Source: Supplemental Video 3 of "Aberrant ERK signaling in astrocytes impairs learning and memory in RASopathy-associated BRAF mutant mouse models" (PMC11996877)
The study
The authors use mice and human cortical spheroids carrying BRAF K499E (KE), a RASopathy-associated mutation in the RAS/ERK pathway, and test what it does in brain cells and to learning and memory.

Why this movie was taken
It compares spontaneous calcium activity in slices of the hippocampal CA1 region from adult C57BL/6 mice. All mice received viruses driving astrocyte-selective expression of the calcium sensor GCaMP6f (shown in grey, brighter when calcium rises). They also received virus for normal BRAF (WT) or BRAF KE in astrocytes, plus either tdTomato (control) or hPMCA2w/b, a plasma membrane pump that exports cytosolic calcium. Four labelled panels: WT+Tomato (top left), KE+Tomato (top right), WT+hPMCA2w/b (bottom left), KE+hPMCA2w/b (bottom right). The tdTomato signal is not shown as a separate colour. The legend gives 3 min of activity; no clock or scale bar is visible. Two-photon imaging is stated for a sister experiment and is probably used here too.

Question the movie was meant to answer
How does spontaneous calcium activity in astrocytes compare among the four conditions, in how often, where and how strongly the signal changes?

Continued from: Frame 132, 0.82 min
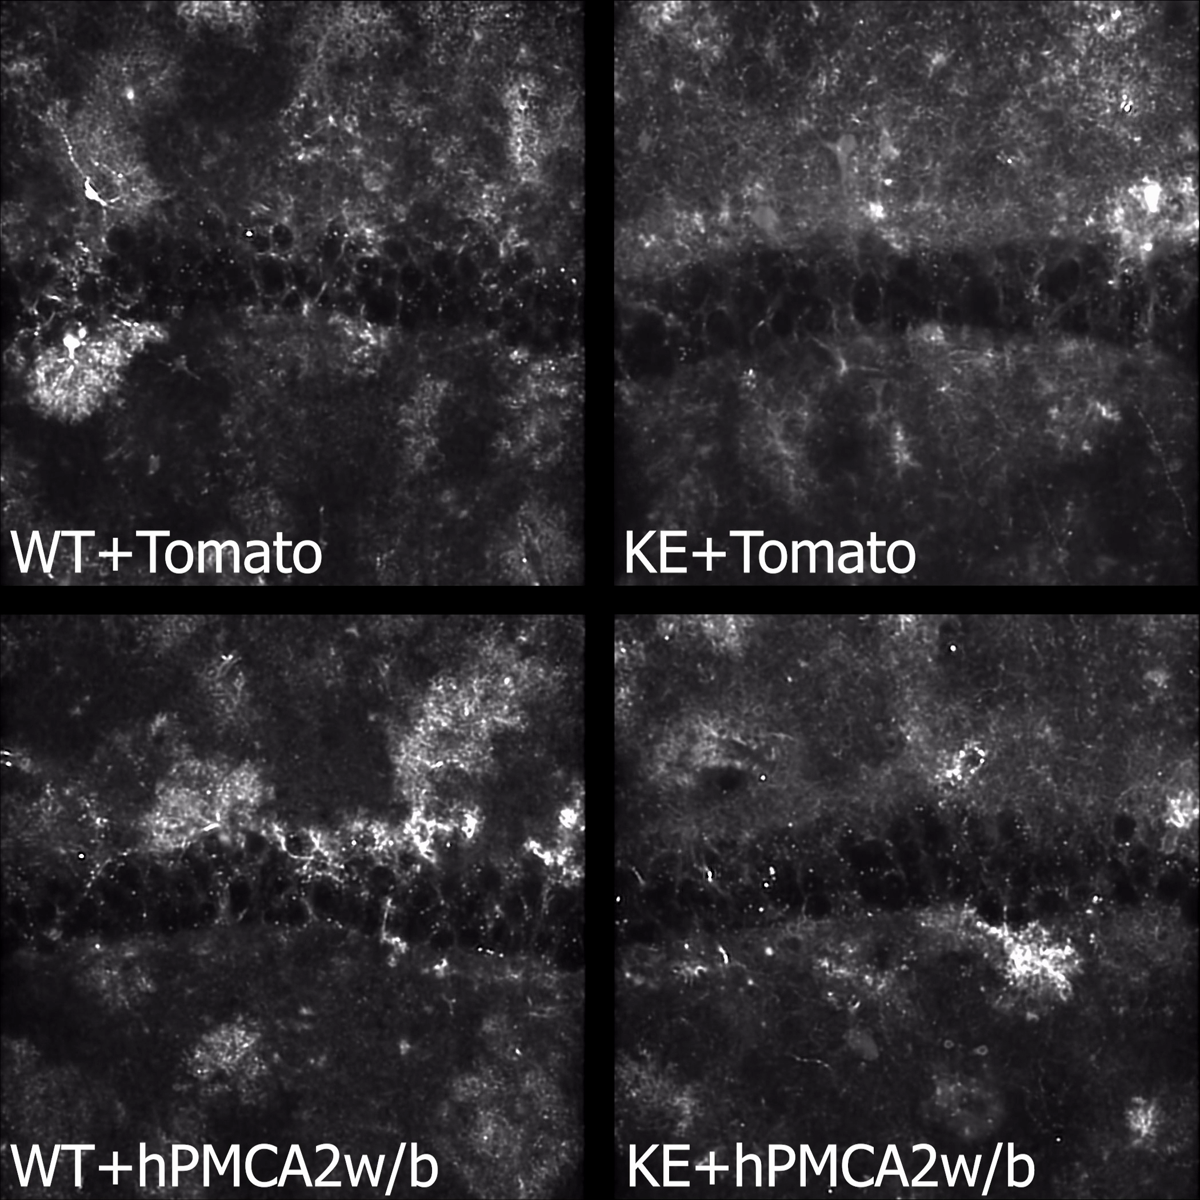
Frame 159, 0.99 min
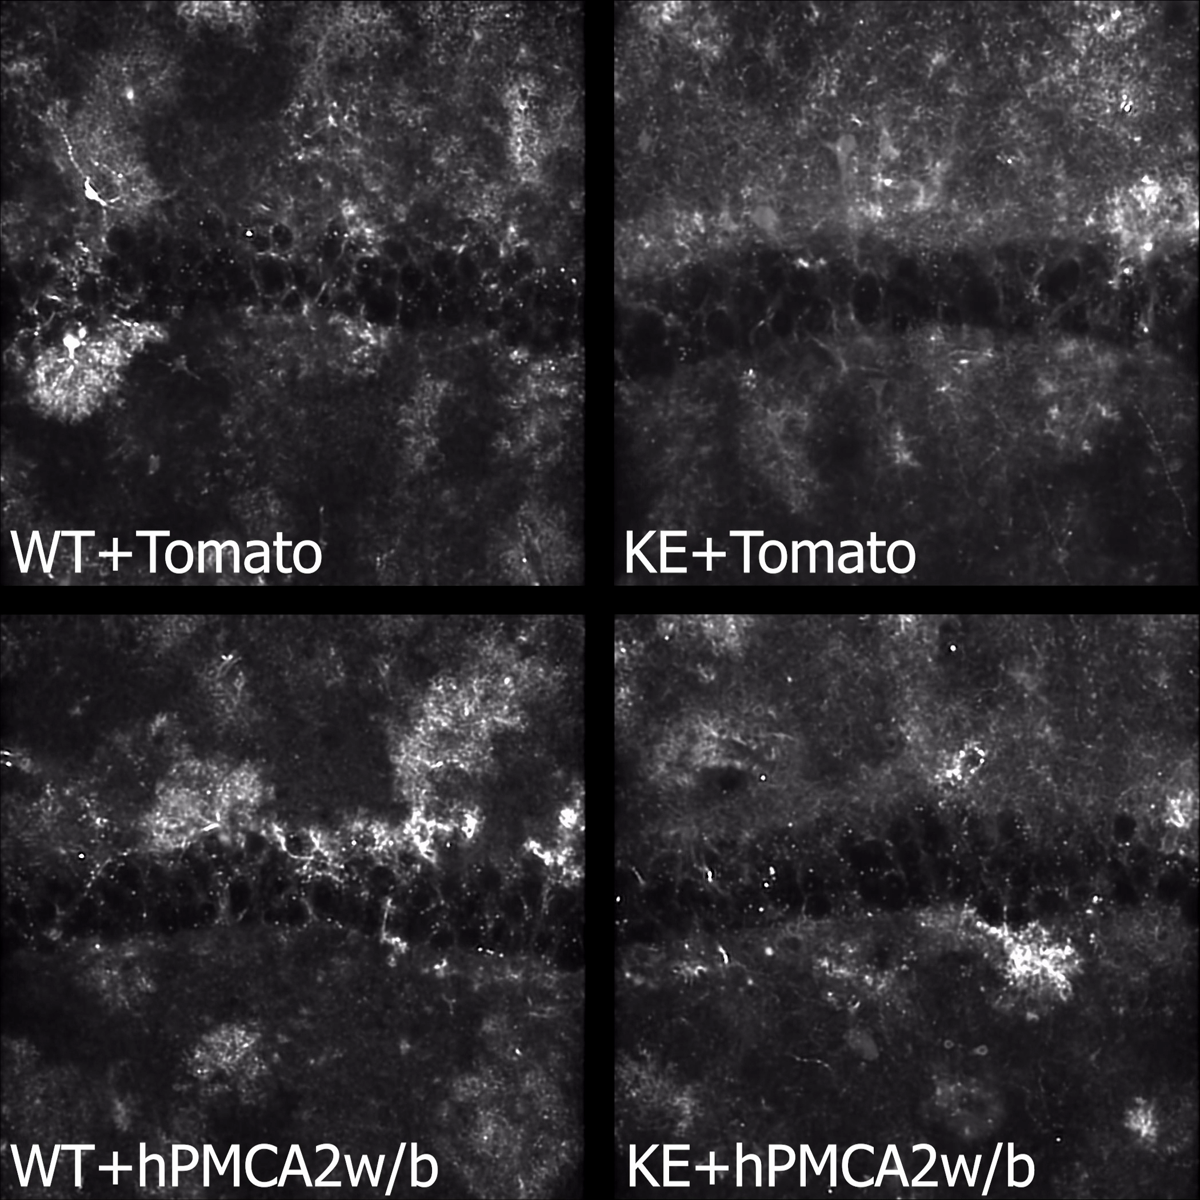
Calcium in the KE+Tomato astrocytes is falling at several long-lasting sites while new microdomains switch on. The compact part of the cluster finally weakens, so extrusion and reuptake probably now outpace release there. Beyond the far border, the branching structure first brightens further for about four seconds and then fades, and the nearby small site declines.

Along the first border, the focal spot away from the cluster dims as a short process just deeper in the neuropil lights within about five seconds and holds. A curved process beyond it then brightens more slowly. Calcium may have spread between linked branches, or separate sites fired. The curve might be an endfoot around a vessel, but no vessel wall is clear. A small process between the pyramidal cell bodies then brightens in the last few seconds.

The other conditions are active at fewer sites. In WT+Tomato, a compact site at the layer's edge flares late while the earlier neuropil patch slowly clears. In KE+hPMCA2w/b, a soft, star-shaped patch away from the layer nearly doubles in brightness as the twice-active one clears. In WT+hPMCA2w/b, one small patch far from the layer brightens and begins to fade. Events thus occur in every panel, but KE+Tomato leads in number.

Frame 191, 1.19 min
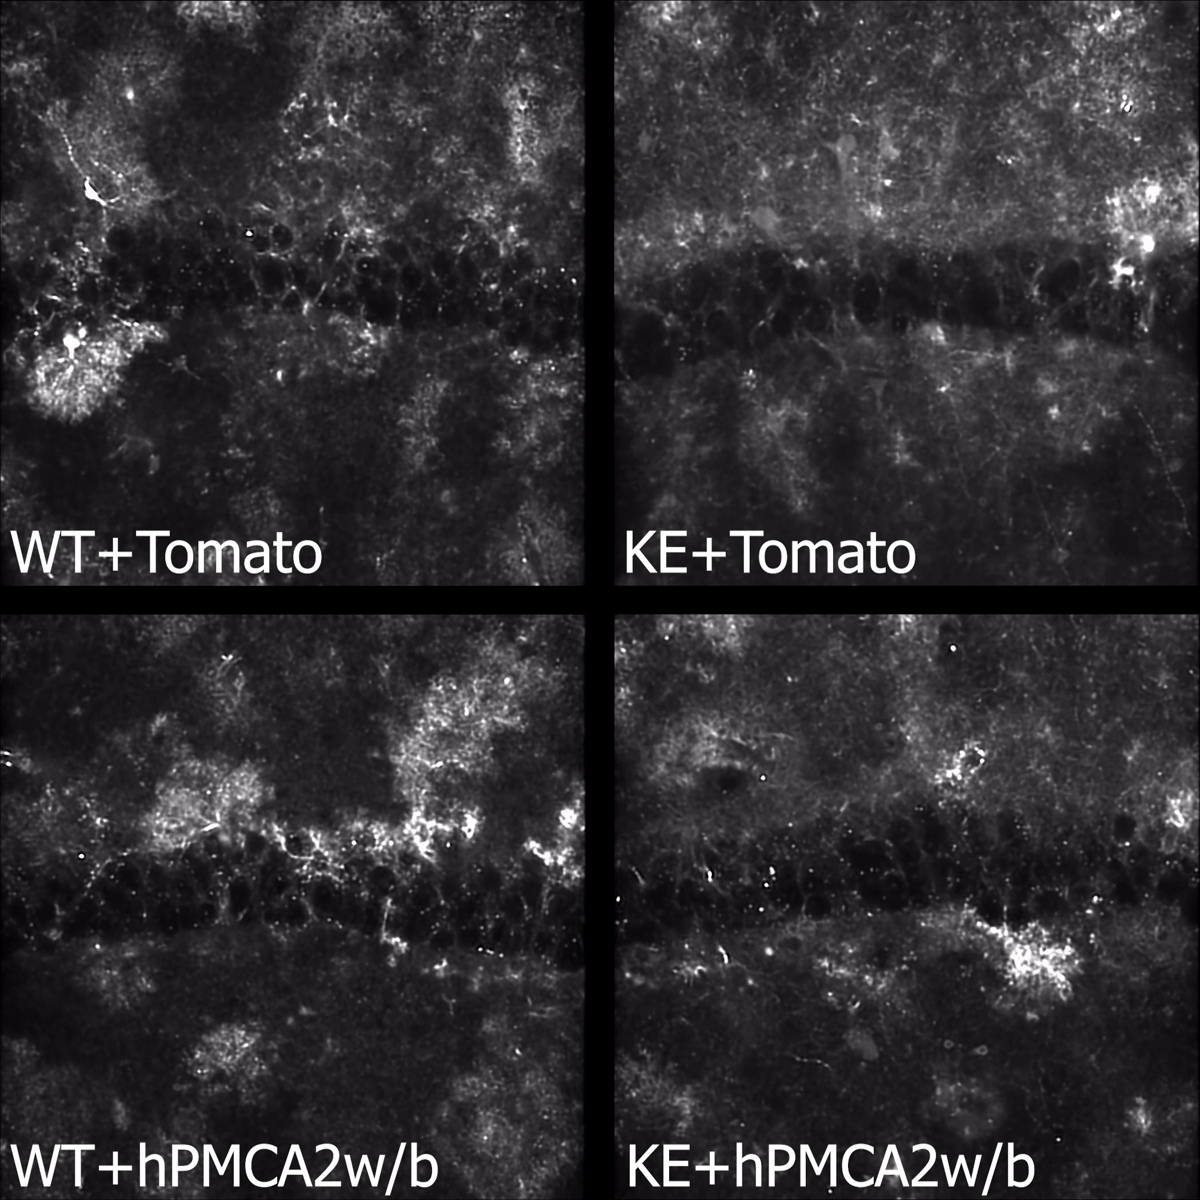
The KE+Tomato cluster fires again at the edge of the cell layer. The process reaching among the pyramidal cell bodies lights within about two seconds and stays bright. The compact part at its base was already bright and slowly rising, and it swells over the next several seconds. The process may therefore have boosted calcium at its base, but it did not clearly start the rise. This renewed activity suggests that the endoplasmic reticulum can refill and release again within a minute.

The curved process in the neuropil fades over several seconds, too brief for a stable endfoot label to explain its signal. The small process between pyramidal cell bodies peaks and weakens, and a new patch on the far border switches on in the last few seconds.

In WT+Tomato, a small group of neuropil processes brightens and persists, while the flare at the layer's edge and the older patch fade. In KE+hPMCA2w/b, the star-shaped patch clears, and the bushy territory far from the cell layer loses much of its signal, so part of that bright territory was raised calcium rather than only sensor. WT+hPMCA2w/b clears its small patch. With events in all four panels, pump damping must be judged by number and size, not by silence.

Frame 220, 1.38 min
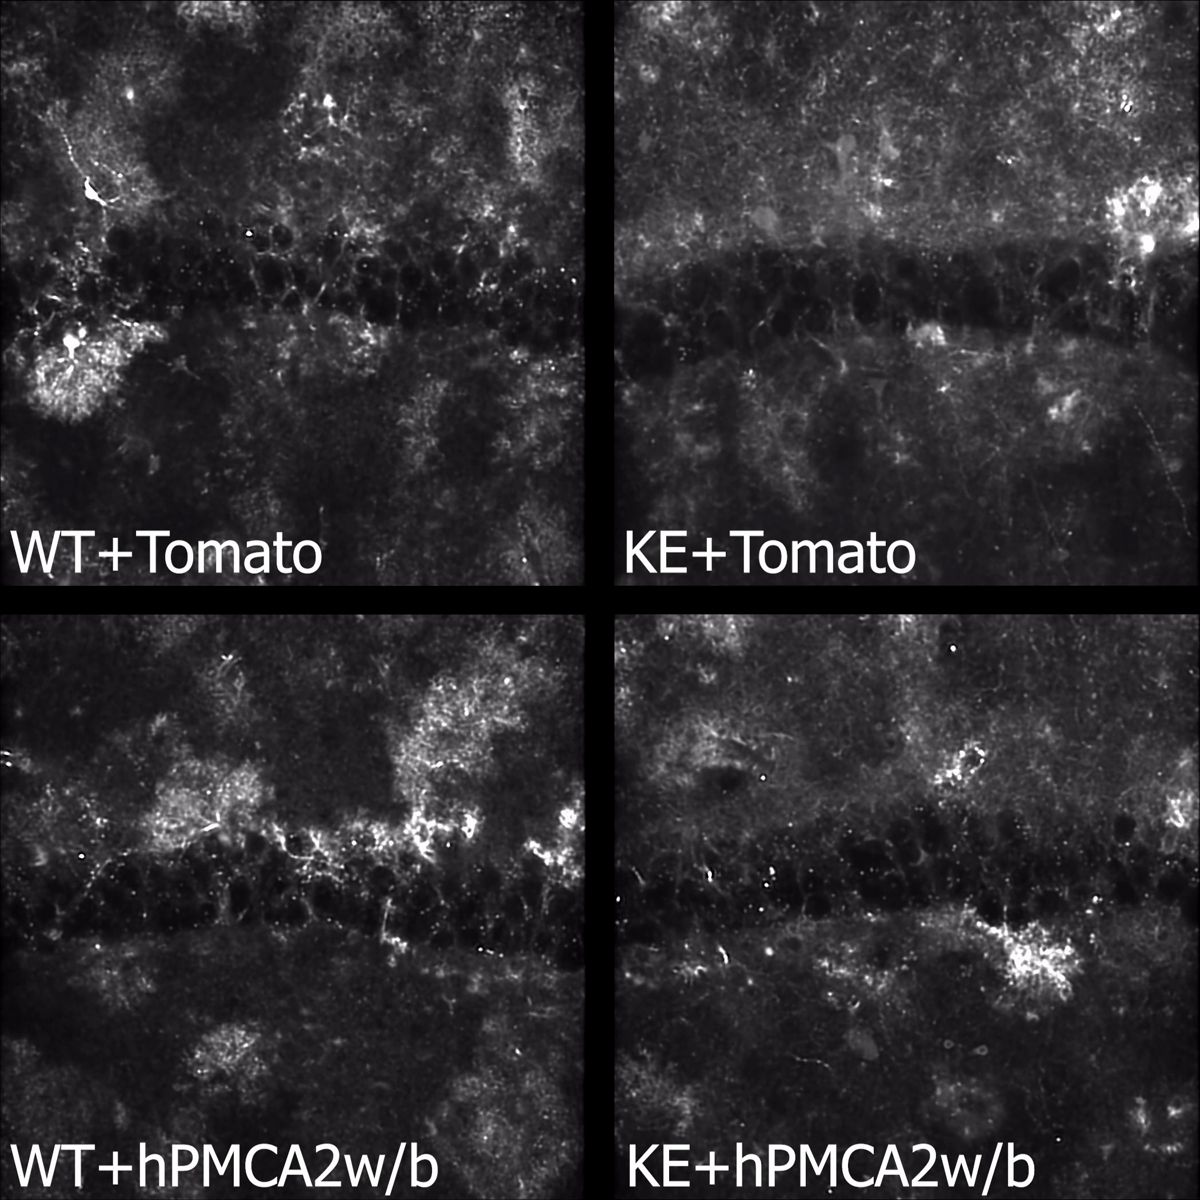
Calcium in the KE+Tomato cluster is now higher in the bushy arbor than in the process among the neurons. The process among the pyramidal cell bodies fades over about five seconds, while the compact part at its base stays high and the branches on the cluster's neuropil side brighten. The possible soma or main branch may be passing calcium or IP3 to its finer branches, though local release there could look the same.

At the far border, the new patch strengthens within a few seconds and holds. Deeper in the neuropil, a small spot grows over about five seconds into a branched patch that persists, probably as release recruits adjoining branches. A thin process at that border brightens late, while the small process between pyramidal cell bodies clears.

In WT+Tomato, the active group of processes concentrates into a few brighter spots, so its event continues locally. WT+hPMCA2w/b produces its sharpest event so far: one small site near the cell layer more than doubles in brightness and starts to fade, while a bright process at the layer's opposite edge loses about a third of its signal. In KE+hPMCA2w/b, a new patch lights beside the shrinking territory far from the layer. Small, isolated events therefore persist with the pump present.

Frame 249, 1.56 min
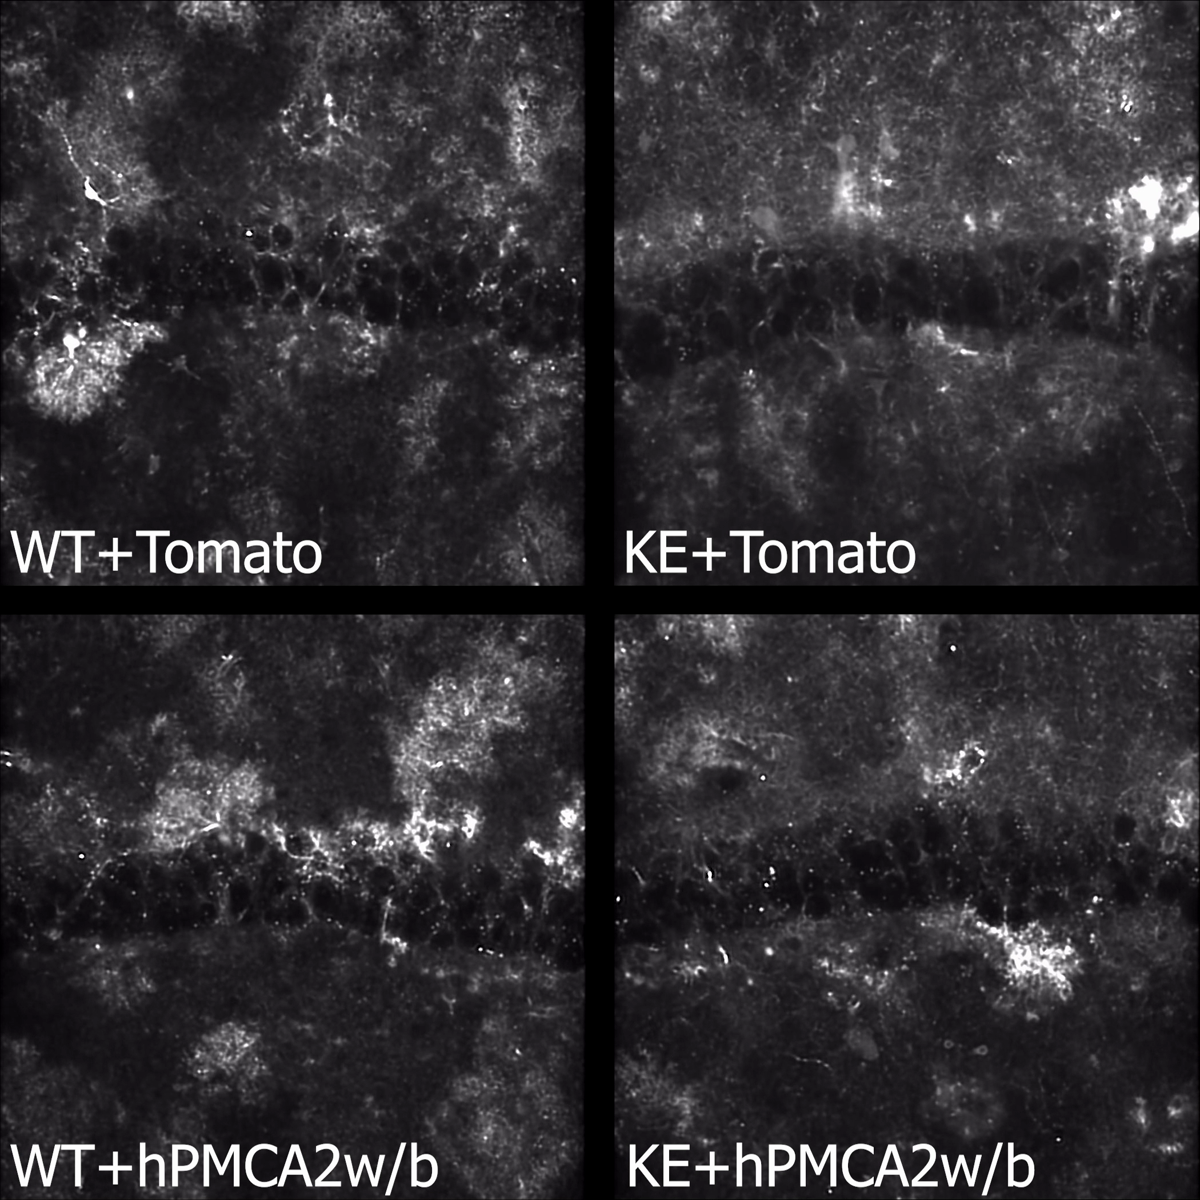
The KE+Tomato astrocytes recruit a new neuropil domain while an earlier one clears. At the first border, well away from the cluster, a structure extending from the cell layer into the neuropil brightens over about four seconds and stays high. Two small spots along that border also switch on in turn. Beyond the far border, the branched patch fades over a similar time, so release and clearance are controlled locally even when both run at once.

The far-border patch holds while the thin process beside it grows brighter, perhaps as calcium passes into an adjoining branch. In the cluster, the core brightens further and its brightest zone broadens, while processes entering the pyramidal layer strengthen modestly late. This prolonged event probably reflects continued release or influx keeping ahead of extrusion.

In WT+Tomato, the active group fades at several spots but remains bright at one, so its local event is shrinking. KE+hPMCA2w/b fires at two places: the patch beside the far territory peaks midway and holds, and a small site next to the ring-like structure brightens within a few seconds and partly clears. If that ring is an endfoot, the astrocyte supplying it is active close by. In WT+hPMCA2w/b, the focal site near the layer clears.

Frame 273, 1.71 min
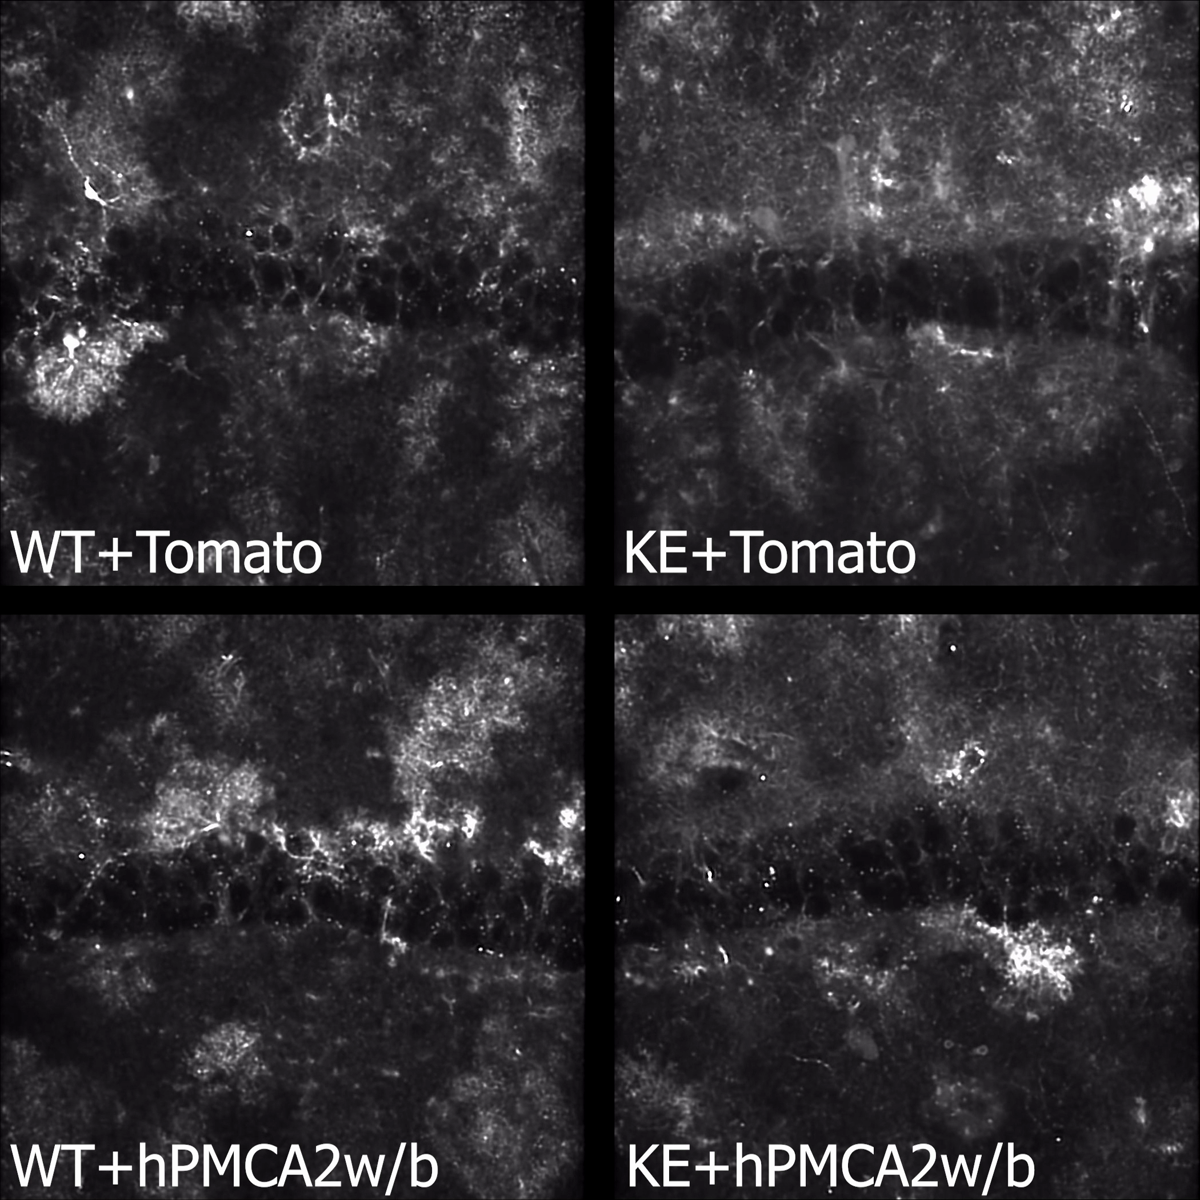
Calcium activity in KE+Tomato moves sideways through the neuropil as the recently recruited domain clears. The structure extending from the first border fades over most of the interval, while a group of spots beside it brightens and stays bright. A second group, farther along toward the cluster, builds over the second half. This order fits IP3 or calcium passing between adjoining branches, or between neighbouring astrocytes through gap junctions, although independent sites firing in turn are possible.

The cluster's core weakens slowly, so clearance is probably beginning to exceed release, yet a small site at the far end of a process in the pyramidal layer switches on at the end. Distal processes can therefore fire while the core is declining. At the far border, the thin process brightens further while the patch beside it holds near the same level, so calcium need not have left the patch to reach that branch.

WT+Tomato keeps its local event going in the same few processes, now arranged as a loose ring. In KE+hPMCA2w/b, both recent events clear, so extrusion and reuptake restore these sites within roughly ten to twenty seconds. WT+hPMCA2w/b shows only slight flicker.

